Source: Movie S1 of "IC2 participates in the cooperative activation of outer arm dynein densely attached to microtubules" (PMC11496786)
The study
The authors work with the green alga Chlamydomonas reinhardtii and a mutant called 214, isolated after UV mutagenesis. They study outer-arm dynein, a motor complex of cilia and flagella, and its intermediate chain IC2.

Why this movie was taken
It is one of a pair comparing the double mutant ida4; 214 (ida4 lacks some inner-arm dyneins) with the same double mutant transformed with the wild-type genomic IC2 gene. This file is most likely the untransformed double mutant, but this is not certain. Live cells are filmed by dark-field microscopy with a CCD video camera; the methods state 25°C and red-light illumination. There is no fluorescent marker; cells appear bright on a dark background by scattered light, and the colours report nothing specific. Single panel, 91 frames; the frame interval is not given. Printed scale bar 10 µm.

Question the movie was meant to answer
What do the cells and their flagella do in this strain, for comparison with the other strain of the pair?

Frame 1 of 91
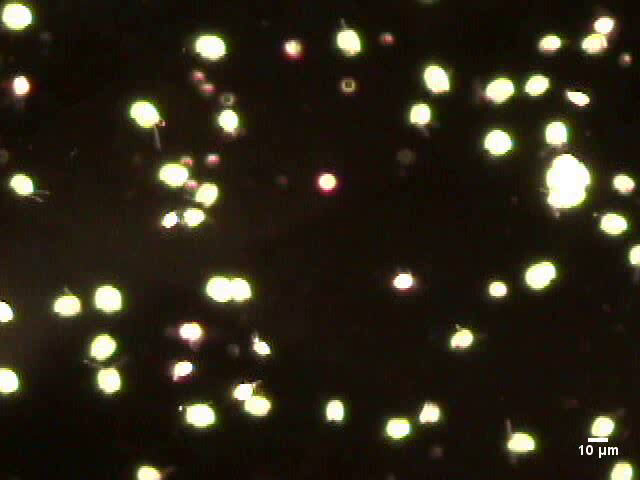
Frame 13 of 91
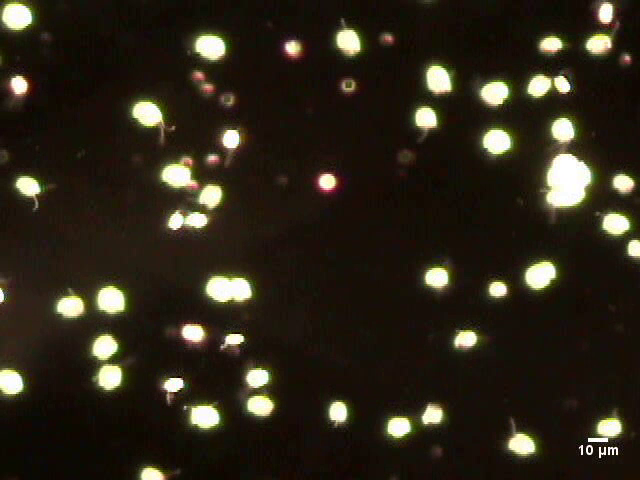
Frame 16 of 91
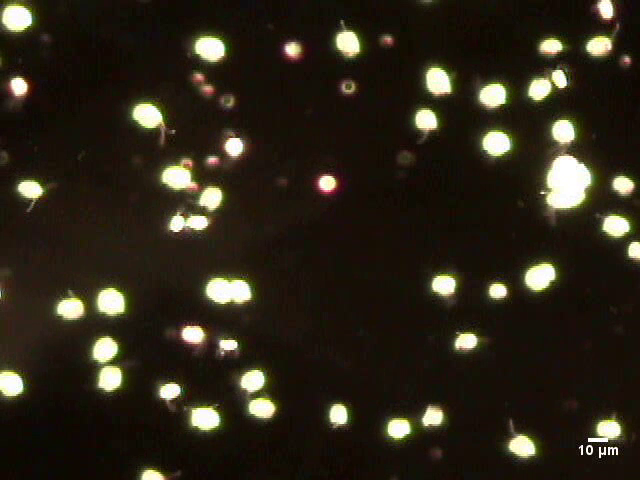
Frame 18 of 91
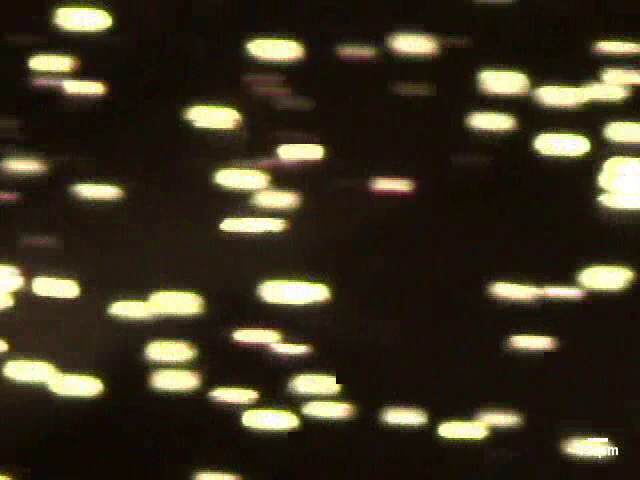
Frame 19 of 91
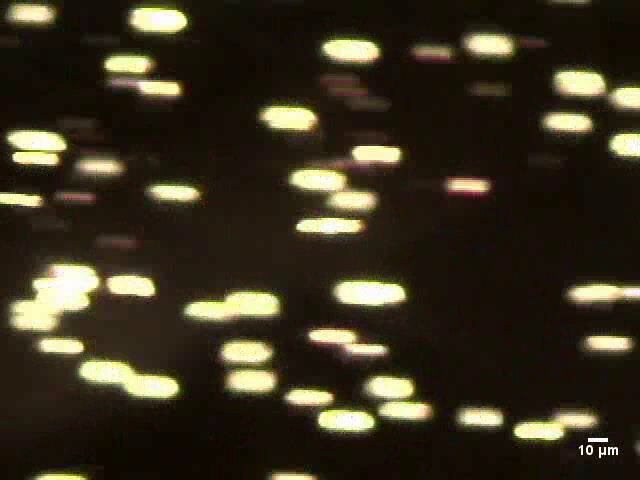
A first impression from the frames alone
Swimming cells lead with sharp, gathered flagella instead of showing a blurred breaststroke envelope. Seen: while moving about 1 µm per frame, several cells show a thin, distinct flagellar line or narrow bundle in front of the body in successive samples. Established: a normal breaststroke at tens of beats per second, filmed at ordinary video exposure, should give a side-to-side haze. Inference: these cells may beat slowly, or at low amplitude near the tips with the bases held forward. That would be an unusual waveform for ida4 with partly restored outer arms. If the unknown frame interval is long (near a second), the same rate would approach gliding speed, so gliding is not fully excluded. The curved paths, the flagella gathered at one end and the apparent depth changes argue against gliding. Beat sampling by chance at one phase is also possible.

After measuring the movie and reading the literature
Crisp flagella and blurred flagella alternate in swimmers
Most swimming algae in this movie at times show one crisp line ahead of the body, but many of the same cells also show two blurred side lobes, so the crisp line does not replace the blur of beating; a changing view of the beat is the likeliest reason, but that was not tested directly.

The first reader saw swimming cells led by crisp flagella in place of a blurred breaststroke, and suspected a slow or low-amplitude beat.

What could not be tested comes first. The cell's roll was not measured directly, and the beat is faster than the film can follow. So the cause of the crisp line remains inference, and one check against a steady roll failed in part.

Which strain? S1 is the paralysed double mutant and S2 the rescued swimmer. The other file holds still cells (median 0.01 µm per frame), so this one is the rescued strain. At an inferred 30 frames per second the swimmers match the roughly 22.6 µm/s of Fig. 3 and are far too fast for gliding (0.9-1.5 µm/s).

The line is real: 9 of 12 swimmers show it for at least 3 frames, and it points along travel in 67 of 74 frames. It is as narrow as a still flagellum. But it fills only 21% of swimmer frames. All 12 swimmers also show two lobes, and 9 of 12 show both states. Two lobes alone do not show beating, since 40 of 69 paralysed cells have them. Their width does: 30 degrees in swimmers against 15 in paralysed cells, with both lobes broad in 51% against 7% of frames. On that stricter test 6 of 14 tracks show both a line and blurred lobes. So the stated contrast, line instead of blur, fails.

Why does the view change? Chlamydomonas rolls as it swims (1-2 Hz in wild type). Edge-on, both flagella would project onto one line; face-on, into two lobes. A schematic model gives these two views, and exposure, about 0.4 of a frame, makes freezing of the beat unlikely. But numbers count against a steady roll alone. The model line lasts 1-2 frames at 1 Hz; 5 of 12 swimmers hold it for 6-9. A slow roll of 0.3 Hz would allow 8, yet swimmer A switches from line to lobes between frames 9 and 10. The bisector of the lobes follows travel in only 105 of 163 frames. Uneven turning, or a real change in amplitude, may contribute; reduced amplitude is already known for inner-arm mutants.

I hold the changing view at 60%, reduced or varying amplitude at 25%. The paper reports recovered swimming and its speed, not the waveform. Filming ida4 and the rescued strain at 500-1000 frames per second would decide. As it stands, this is an ordinary sight in swimming cells, with no unusual waveform shown.

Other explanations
Low-amplitude or changing beat, alone or added to view angle: about 25%. For: long line spells, abrupt switches, lobes only about 30 degrees wide, and reduced bend amplitude known for inner-arm mutants. Against: lobes in all 12 swimmers, blurred relative to S1; in the model low amplitude face-on gives two separated lines, not one axial line.
Slow beat, near standstill: about 6%. Against: swimmer lobes are wider than still flagella and cells move at swimming speed.
Stroboscopic sampling: about 6%. At 57 Hz (ida4, Fig. 1) and an inferred 30 frames/s, the exposure covers about 0.7 beat, so crisp freezing is unlikely, but at lower beat frequency it could contribute.
Gliding: about 2%. Published 0.86-1.49 µm/s; here 1.0-1.7 µm/frame at best would need about 1-2 frames/s. 91 and 271 frames equal 3x30+1 and 9x30+1, suggesting 30 frames/s (inference).
Codec or display artefact: about 1%. No duplicated frames; lines move with cells, though compression blocks and saturation are visible.

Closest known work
PMC7617974 (opened, passages) is nearest: wild-type Chlamydomonas rolls at 1-2 Hz with a beat tilted about 17 degrees out of plane. Same: a rolling biflagellate presents its beat plane at changing angles. Differs: wild type, high-speed, and it does not discuss lines and lobes at video rate in the passages read. What is left as new: only a description of alternating views in the rescued ida4; 214 strain.
PMC3679542 (opened, passages): gliding, flagellum first, 0.86-1.49 µm/s; far slower.
PMC11496786 (source, opened): recovery and speed of swimming, not waveform.
PMC3973360, PMC12423655 (listings only, not opened): high-speed waveform tracing.

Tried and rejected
Steady 1 Hz roll as the full account: rejected on spell length (model 1-2 frames, seen up to 9). My first report said 2-4 frames in the model; the measured value is 1-2. Two lobes as proof of blur: rejected, since 40 of 69 paralysed cells show them; replaced by lobe width, which cut the both-states count to 6 of 14. Sharpness as a swimmer-only trait: rejected, 22% of mover and 16% of slow-cell frames pass. Gliding: speed mismatch. Short-shutter freezing: exposure too long. Beat frequency could not be recovered. Slow cells are a mixed group. Some bisector errors may come from neighbouring cells, lobes merged with the body, or noisy travel direction; not checked. Drift of about 0.1 µm/frame was not removed.

